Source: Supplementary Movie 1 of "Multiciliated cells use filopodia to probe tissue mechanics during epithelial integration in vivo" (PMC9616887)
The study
The authors film the skin of living Xenopus laevis embryos, where multiciliated cell (MCC) precursors move up from a deeper layer and join the superficial epithelium of mucus-producing goblet cells. They ask how an arriving cell and the overlying tissue interact mechanically, and how the place of insertion is chosen. Epithelial vertices are the points where the junctions of neighbouring goblet cells meet.

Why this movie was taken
It is part of the basic description of migrating MCCs as they begin to move into the superficial layer, with no perturbation described. Green is LifeAct-GFP, an F-actin marker expressed in MCCs from the α-tubulin promoter. Magenta is Utrophin-RFP, an F-actin marker expressed in the overlying goblet cells from the nectin promoter. Both are pseudo-colours. Single panel: a 3D rendering of a confocal time-lapse (embryos imaged live from about stage 13). The printed clock runs from 0 to 96 min; the exact frame interval is not stated for this movie. No scale bar is visible in the frames seen.

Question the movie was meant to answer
How do the F-actin and the position of an MCC change over time relative to the junctions and vertices of the overlying goblet cells?

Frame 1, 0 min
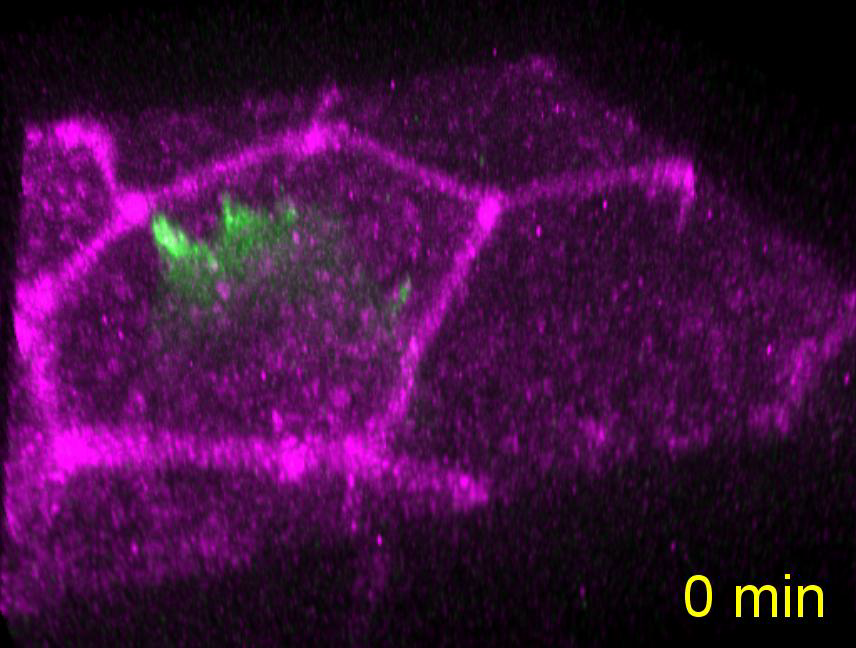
The embryonic skin here is two layers caught at the moment they begin to mix: an MCC precursor from the deeper layer is probing the underside of the goblet-cell sheet before joining it. The goblet cells form a sealed epithelium, each bounded by a belt of junctional actin. Utrophin-RFP outlines these belts and is strongest at several vertices, where the belts of neighbouring cells converge and, in epithelia generally, tension from several junctions is borne at one point. To insert, an MCC must push between goblet cells, make junctions with them and expand an apical surface without breaking the barrier; from other work on this skin, such cells usually emerge at vertices.

At this point the MCC has no visible apical surface in the sheet. Its LifeAct-GFP lies within the outline of a single goblet cell, so the MCC is probably beneath it. The F-actin is gathered into separate pointed protrusions rather than a ring. The brightest ends just short of an actin-rich vertex, a second points toward the adjoining junction, and a small patch sits near the opposite junction. This suggests that the cell is sampling several sites at once. Whether the tip near the vertex is attached or merely close cannot be told yet; persistence there, with the cell body following, would support attachment.

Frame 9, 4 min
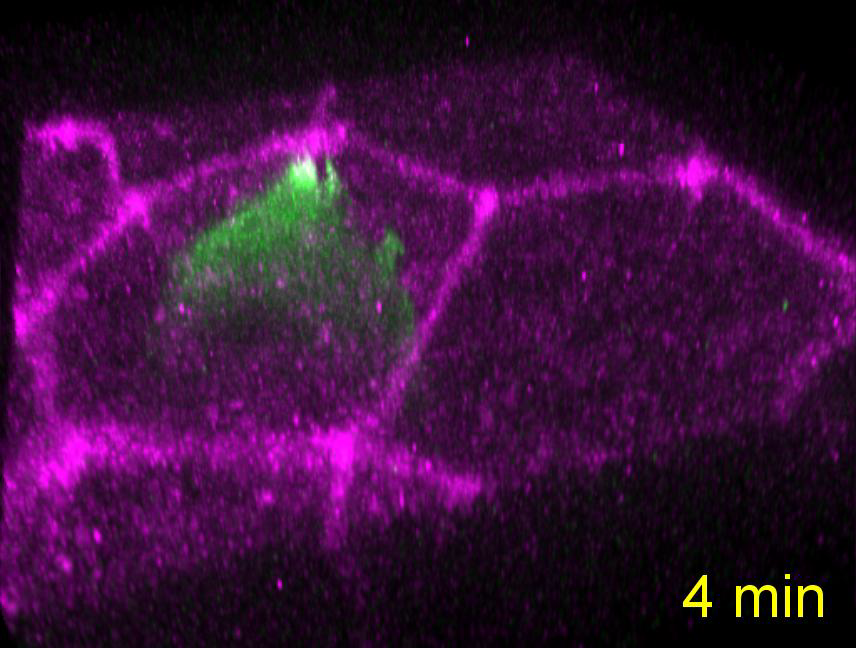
The MCC has switched its exploration from one vertex of the overlying goblet cell to the next, within about four minutes. The protrusion that pointed at the junction between them grew first, brightened with LifeAct-GFP and advanced obliquely along that junction, reaching the neighbouring vertex at about 2 to 3 min. The original protrusion stayed beside its vertex until about 2 min, then shortened and was gone by 4 min. It therefore made no lasting attachment there, or released it.

The two arms overlapped in time, so the cell probably tests sites in parallel and then favours one. Actin assembly at the new front, with loss of the old one, would turn a many-pointed edge into the single wedge now tapering to the vertex. LifeAct-GFP and Utrophin-RFP overlap at its tip, which suggests close contact, though a projection cannot prove adhesion. A small protrusion still flickers on the flank facing the opposite junction, so probing continues. The goblet junctions keep their layout, giving no sign that the sheet is being opened.

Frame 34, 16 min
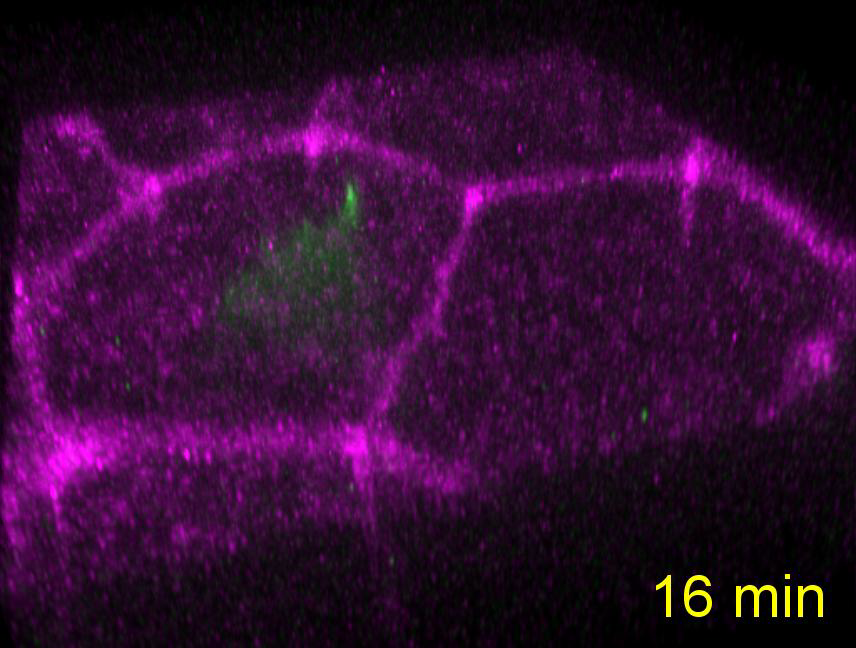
The MCC has let go of its second vertex too, so the wedge at 4 min was another probe rather than a commitment, and my suggestion that the cell had come to favour this site was premature. Until about 6 min its tip stayed at the vertex while flank protrusions flared toward the side junction. By 7 to 8 min the tip had drawn out into a thin LifeAct-GFP strand as the cell front withdrew, and by 9 to 10 min it was free and blunt. Such a strand suggests a real but weak attachment, stretched by retraction until it released.

LifeAct-GFP then dimmed, probably because cortical F-actin disassembled or the cell sank deeper; bleaching could contribute. At 14 min the cell was protruding again: one tip curled over, and at 15 min it had become a bright finger leaning back toward the abandoned vertex without reaching it. By 16 min that finger is already fading and points at the junction just beyond the vertex. Protrusion and retraction therefore cycle over minutes, and the released site can still draw a new protrusion, while the goblet cells stay closed and keep their neighbours.

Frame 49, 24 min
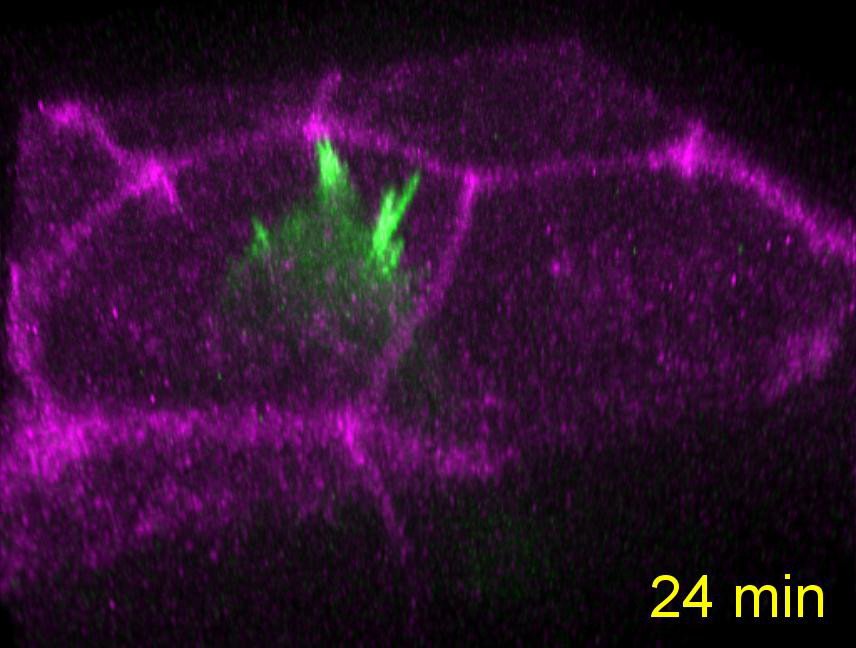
The MCC has launched a new burst of protrusion and gone back to the vertex it released earlier, so letting go does not rule a site out. The slender finger collapsed by 18 min and the cell stayed faint until a thin LifeAct-GFP filament shot out at about 20 min and touched the vertex at 21 min. By 22 min that arm had thickened into a bright wedge, as if a fine exploratory process were reinforced by further actin assembly.

From 22 min a second cluster of spikes flared on the flank while the wedge shortened slightly. At 24 min the first arm again touches the vertex, the flank cluster points toward the next vertex along without reaching it, and a small spike faces the first one visited. The front is again sampling several directions in parallel. At about 19 min a few faint LifeAct-GFP spikes also flickered beneath the neighbouring goblet cell, close to the side junction between the two and separate from this front. They may belong to a second MCC or to a deep arm of this one. The recovery argues against bleaching as the main cause of the earlier dimming. The goblet junctions keep their layout, with no opening visible.

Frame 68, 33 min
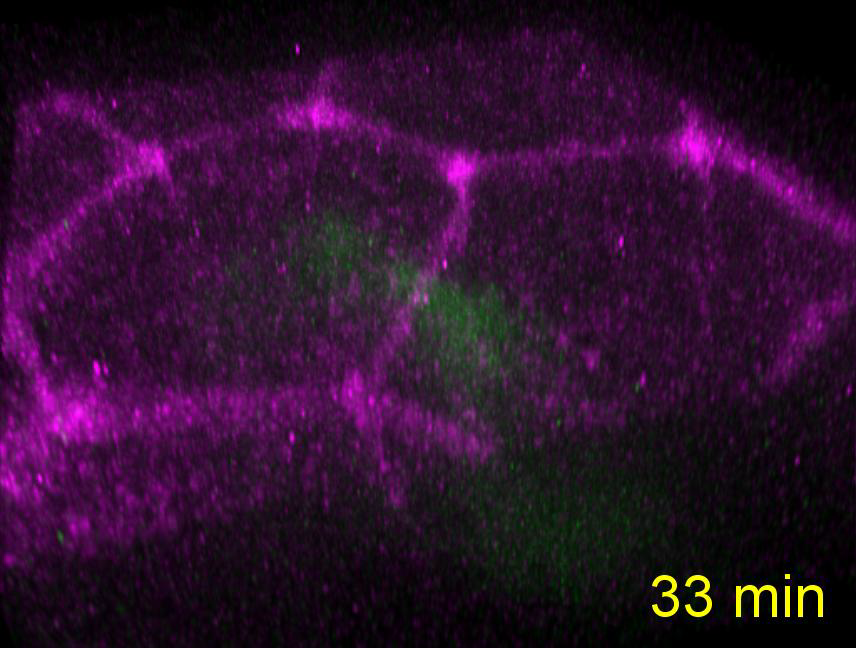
The MCC has withdrawn from its vertex again, and MCC F-actin now lies beneath two goblet cells, through either sideways movement of one cell or the arrival of another. The flank spikes collapsed first, by 25 min, leaving a single wedge at the revisited vertex. That too was gone by 27 min, and the front became rounded and dim, consistent with rapid disassembly of the protrusive actin.

At 26 min, while the wedge still pointed at its vertex, a rounded LifeAct-GFP patch lit up beneath the neighbouring goblet cell, at the end of a faint band running from the first front under the side junction. A fine filament and then short spikes rose from it at 27 to 29 min, and by 32 to 33 min the stronger signal lay on that side. The signal passes the junction without parting it, which supports a position below the sheet. A diffuse deeper signal below the new patch roughly doubled between 24 and 33 min, as if a cell body were rising or moving in there. The connecting band fits one cell crawling or spreading sideways; the separate start of the patch fits a second MCC. The goblet junctions keep their layout, with no insertion visible.

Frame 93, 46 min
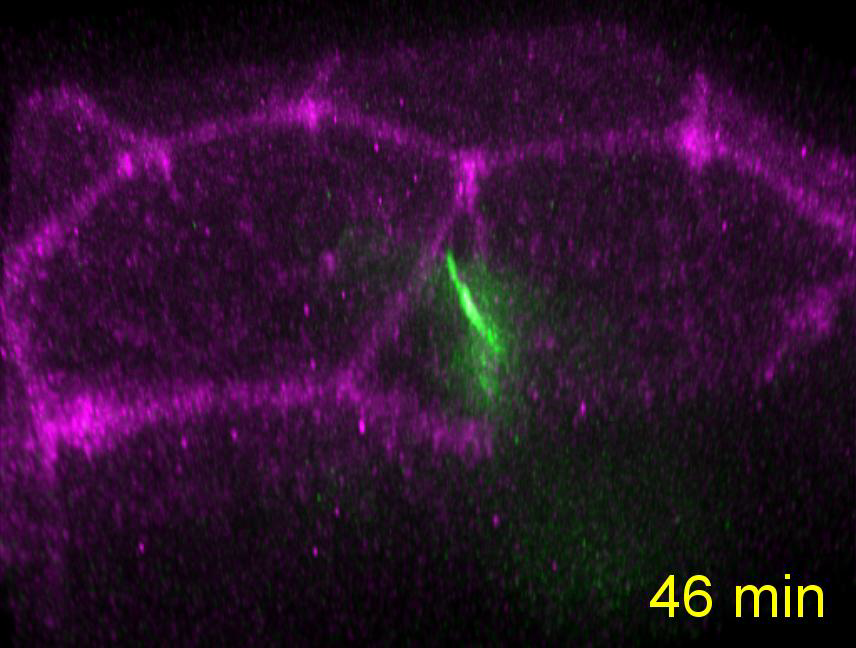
MCC protrusive activity has shifted to the neighbouring goblet cell's side of the junction, where a stronger bout began. LifeAct-GFP stayed dim on both sides until about 37 min. A long, straight streak appeared from 38 min, and by 40 min spikes flared along the side junction, with a fine one reaching toward the next vertex beyond. By 41 to 43 min a crown of spikes pointed along the side junction toward its vertex, ahead of the streak. The spikes stopped just short of the vertex and were reduced to two by 44 min; now one bright oblique strand remains, its tip beside the junction. Signal under the first goblet cell has nearly gone, consistent with one front relocating, or with one MCC retreating as another takes over.

Rapid actin assembly probably built the crown. A faint Utrophin-RFP line below the vertex, visible in places since about 30 min, became long at 41 to 43 min, and at 46 min it lies along the MCC strand and shares its slant. Goblet and MCC actin therefore meet along one line, probably a lateral edge where goblet cells abut and against which the MCC is pressed; some overlap from projection or signal leaking between channels cannot be excluded. No opening or MCC apical surface is visible.

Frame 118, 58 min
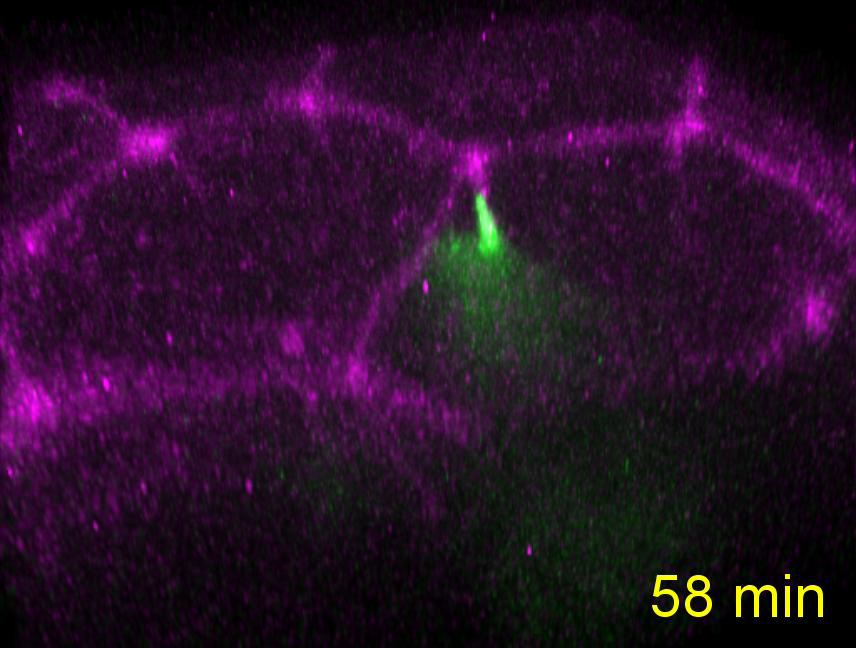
The MCC has concentrated its protrusive actin into one wedge aimed at the vertex where the side junction ends, and its front has followed. The oblique strand faded by 48 to 49 min, but an upright streak re-formed below the same vertex at 51 to 52 min. The individual bundles are therefore transient, while the line they form on recurs. Short spikes rose beside the junction at 52 min, and at 54 min a thin filament crossed to the first goblet cell's side, showing that the search still spanned both cells.

That filament shortened to a stub by 56 min, when a broader LifeAct-GFP protrusion grew nearer the vertex; by 57 to 58 min this had become the dominant wedge. Its tip meets a Utrophin-RFP strand that again descends from the vertex, and the diffuse MCC signal behind has moved closer and narrowed toward it. This fits actin-driven advance along the line where goblet cells abut, perhaps with traction on the vertex, though earlier wedges also let go. The sheet still shows no opening and the MCC no apical surface.

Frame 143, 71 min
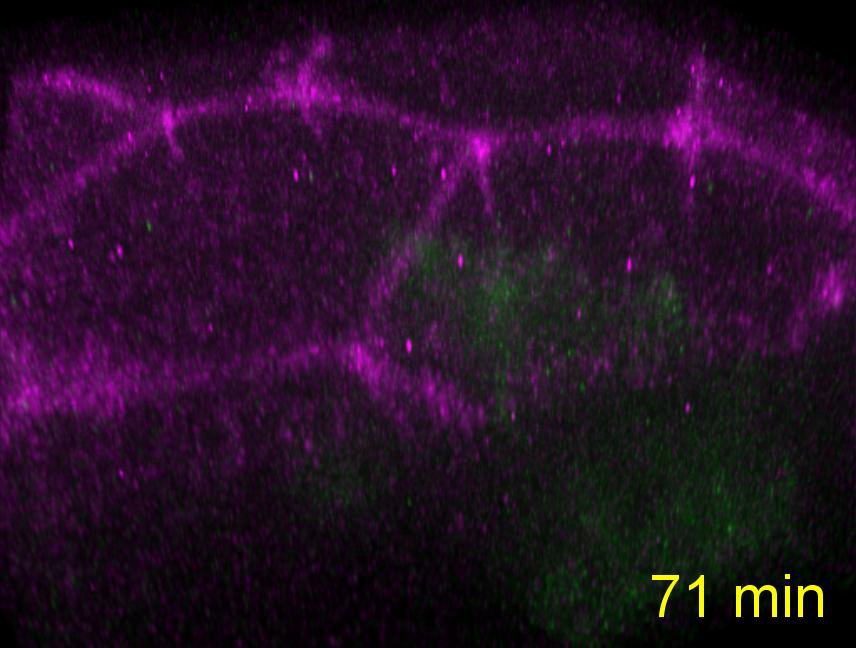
The MCC has released this wedge as well and swung back to a broad search. The wedge split into two spikes by 60 min, re-formed as one point on the Utrophin-RFP strand at 61 to 62 min, then became blunt and short of the vertex within about half a minute. Before it let go, a LifeAct-GFP spike had already risen at 61 min farther along under the same goblet cell; by 62 min it was a long filament pointing to the next vertex. Probing of a new site thus overlapped with holding the old one. By 65 min spikes spanned both sides of the side junction, with a separate cluster reaching toward the next vertex; this is either a wide front or a second MCC. Most collapsed by 67 min, while bright strands formed below the side junction's vertex, on the line used earlier. One met the Utrophin-RFP strand at 68 to 69 min, but by 70 to 71 min all were gone, probably through rapid actin disassembly.

The Utrophin-RFP strand outlasts the wedge, and similar strands hang below other vertices with no MCC actin nearby, so it is more likely the goblet cells' lateral actin along the vertex than something the MCC created. The sheet remains closed.

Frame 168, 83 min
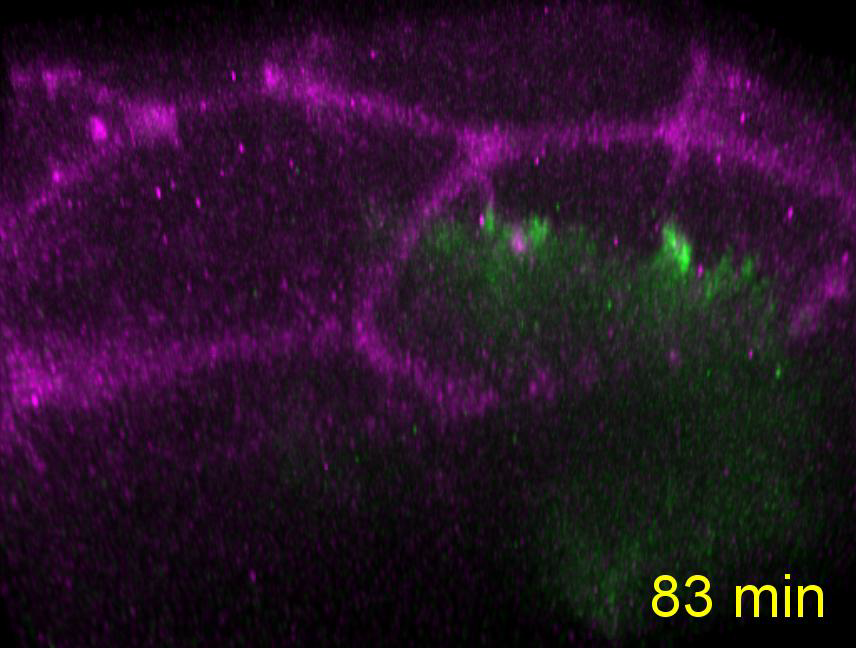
The MCC front has rebuilt its F-actin along a broad edge and is probing two vertices of the same goblet cell at once. It stayed dim until 73 min. By 75 min a row of LifeAct-GFP spikes had risen, one meeting the lower end of the Utrophin-RFP strand below the side junction's vertex. The front then became a nearly continuous band, favouring one wide cell over two, though abutting MCCs remain possible. At 81 min spikes crossed the side junction on one flank and pointed toward the next vertex on the other. At 82 to 83 min the far cluster met the Utrophin-RFP strand hanging below that next vertex, so MCC tips find these strands at more than one vertex. By 83 min the crossing spikes were gone, leaving a small cluster near the first strand and a brighter one below the next vertex, with weaker signal spreading beyond it.

A Utrophin-RFP patch appeared at the front by 78 min and persists. It may be goblet actin responding to MCC contact, or an unrelated accumulation. The side junction now curves more smoothly into its lower vertex, which could be goblet junction remodelling or a tilt of the tissue in this view; the MCC's role is unclear. No opening or MCC apical surface is visible.

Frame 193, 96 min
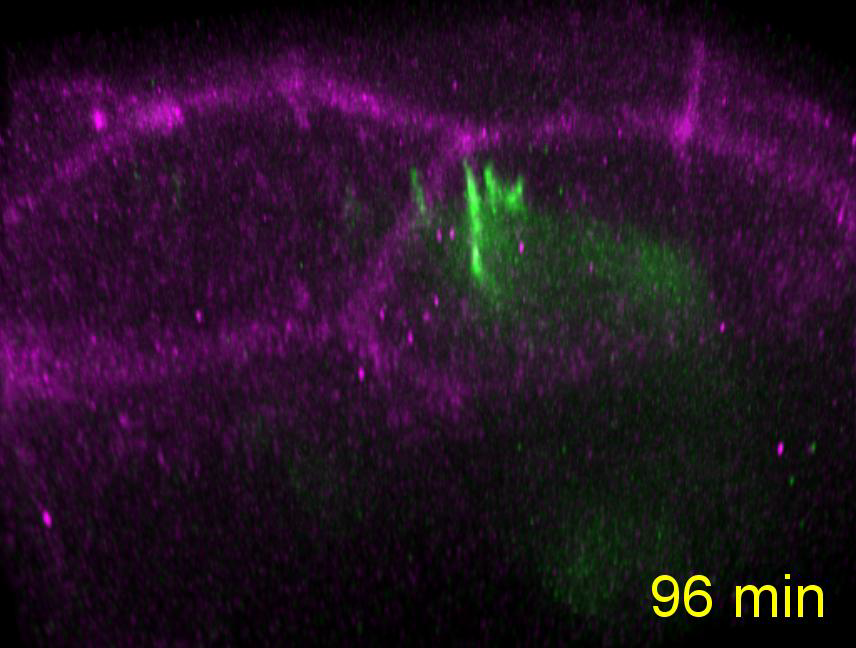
The MCC has swung from a broad search to one polarised front at the vertex where the side junction ends, its far flank now quiet. The search first widened: at 84 to 89 min LifeAct-GFP spikes ran along the edge, a bright cluster flared near the far border of the goblet cell, and at 88 min a tall spike met the strand below the next vertex. From 87 to 89 min a streak below the side junction's vertex became a bright wedge on its Utrophin-RFP strand while the other protrusions collapsed. The far flank then rounded and drew in, as expected if one cell redistributes its protrusive actin and contracts its trailing side.

The cell had not stopped exploring. At 92 to 93 min a long filament crossed the side junction under the first goblet cell, pointing toward the vertex visited early on, and was gone by 94 min. The wedge meanwhile drew out into a long strand whose tip came closest to the vertex at about 95 min and had pulled back slightly by 96 min. The strand may be bundled F-actin bearing traction against goblet lateral actin. The Utrophin-RFP patch lasted until about 94 min, so it was transient. The sheet shows no opening and no MCC apical surface: this vertex is favoured, but after earlier releases, commitment remains unproven.

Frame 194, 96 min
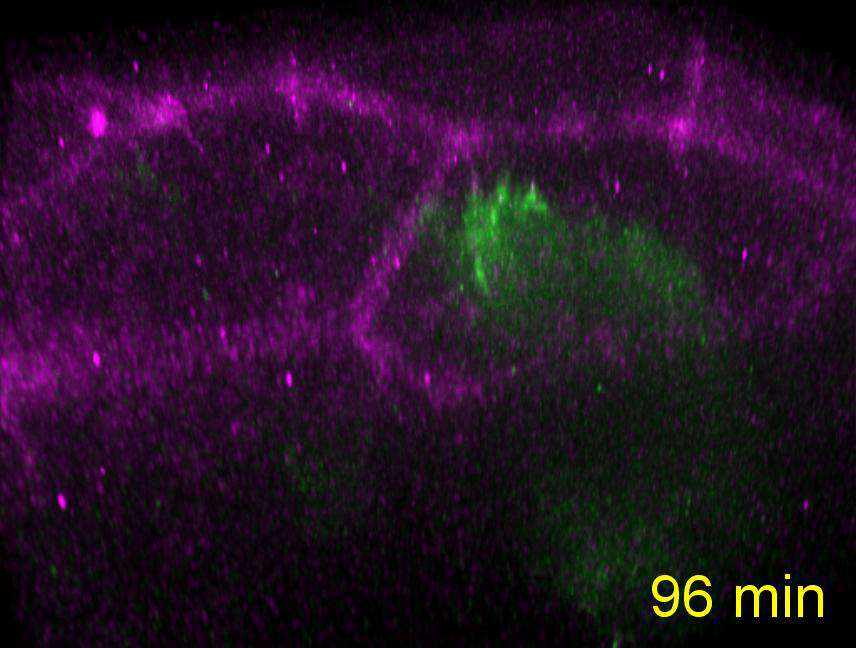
The MCC has dismantled its long actin strand while holding its front near the same vertex, all within the final printed minute. The LifeAct-GFP strand has broken up: only a short lower segment remains, and its upper part has given way to a diffuse patch with a few short spikes ending farther from the vertex. The spike across the side junction has collapsed to a faint remnant. Rapid disassembly or debundling of F-actin into a looser cortical network probably explains this, because the signal has spread rather than vanished and the weaker signal on the far flank is almost unchanged. A separate, faint LifeAct-GFP patch has brightened beneath the first goblet cell, near the first vertex visited. It is well away from this front, so it is probably another MCC.

The goblet vertex showed no clear recoil as the strand disappeared. This weakens my suggestion that the strand bore traction, though a small or slow recoil could be missed. The cell's bias toward this site thus outlasts any single protrusion. The movie ends with the sheet still closed, no MCC apical surface visible and attachment unproven.

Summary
The goblet cells hold a closed barrier while MCC F-actin beneath them searches for a way in, building and dismantling protrusions within minutes. At 0 min LifeAct-GFP lay under one goblet cell, pointing near a vertex. It switched to the next vertex by 2 to 3 min, drew out into a thin strand and let go by 9 to 10 min, then returned at 21 to 24 min and withdrew again by 27 min. From 26 min a patch lit up under the neighbouring goblet cell, joined to the first front by a faint band under the side junction, and by 46 min activity lay there. This is one cell relocating or a second MCC taking over. There the front alternated between narrow wedges (58 min) and broad edges probing two vertices (83 min). From 90 min its strongest protrusions gathered near the side junction's vertex, but the last strand broke up at 96 min. Actin assembly probably drives the search, with weak attachments releasing. No insertion is visible.

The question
The movie answers this partly. MCC F-actin is dynamic and polarised, repeatedly forming spikes and wedges toward goblet vertices (0, 24, 58 and 83 min), with some along or across junctions. Position also changes: the LifeAct-GFP front lies under one goblet cell at 0 and 24 min, beside the side junction at 46 min, and under the neighbour at 83 and 96 min. Vertices are visited, released and revisited, and a new site can be probed before the old one is dropped (61 to 62 min), so reaching a vertex does not commit the cell. A preference for vertices is suggested but not measured. The projection cannot prove adhesion or depth, and insertion is never seen. One cell's identity is uncertain: separate signals appear at 19 and 26 min, and a detached patch under the first goblet cell at 96 min is probably another MCC.

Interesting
First, MCC F-actin alternates between protrusive bursts and dim periods, for example dim before 20 min, bursting at 20 to 25 min and dim again by 27 min. In mammalian cells Rac activity accompanies protrusion and Rho activity follows in retraction (PMC10724141), and similar signalling could act here. I am confident of the bursts, but not of any regular rhythm; imaging Rho GTPase activity alongside LifeAct-GFP in many cells would test it.

Second, Utrophin-RFP strands hang below goblet vertices, and MCC tips meet them at two vertices (58, 62, 69, 75 and 90 min at one; 83 and 88 min at the next). The strand at the side junction's vertex becomes visible only from about 30 min, although Utrophin-RFP fades overall. MCCs are known to lie between the lateral sides of superficial cells before inserting (PMC12274442), so goblet lateral edges could guide or anchor them. The meetings are clear in projection, but guidance is a guess; high-resolution side views with adhesion markers, and goblet-specific actin disruption, would test it.

Third, long straight LifeAct-GFP strands come and go but recur below the same vertex (38 to 48, 51, 66 to 69, 76 and 88 to 96 min), at 41 to 47 min lying along a goblet Utrophin-RFP line. They may be contractile bundles, or cortex pressed into a groove between goblet cells. Their recurrence is clear, their nature is not; myosin imaging, a membrane marker and laser cutting would distinguish these.

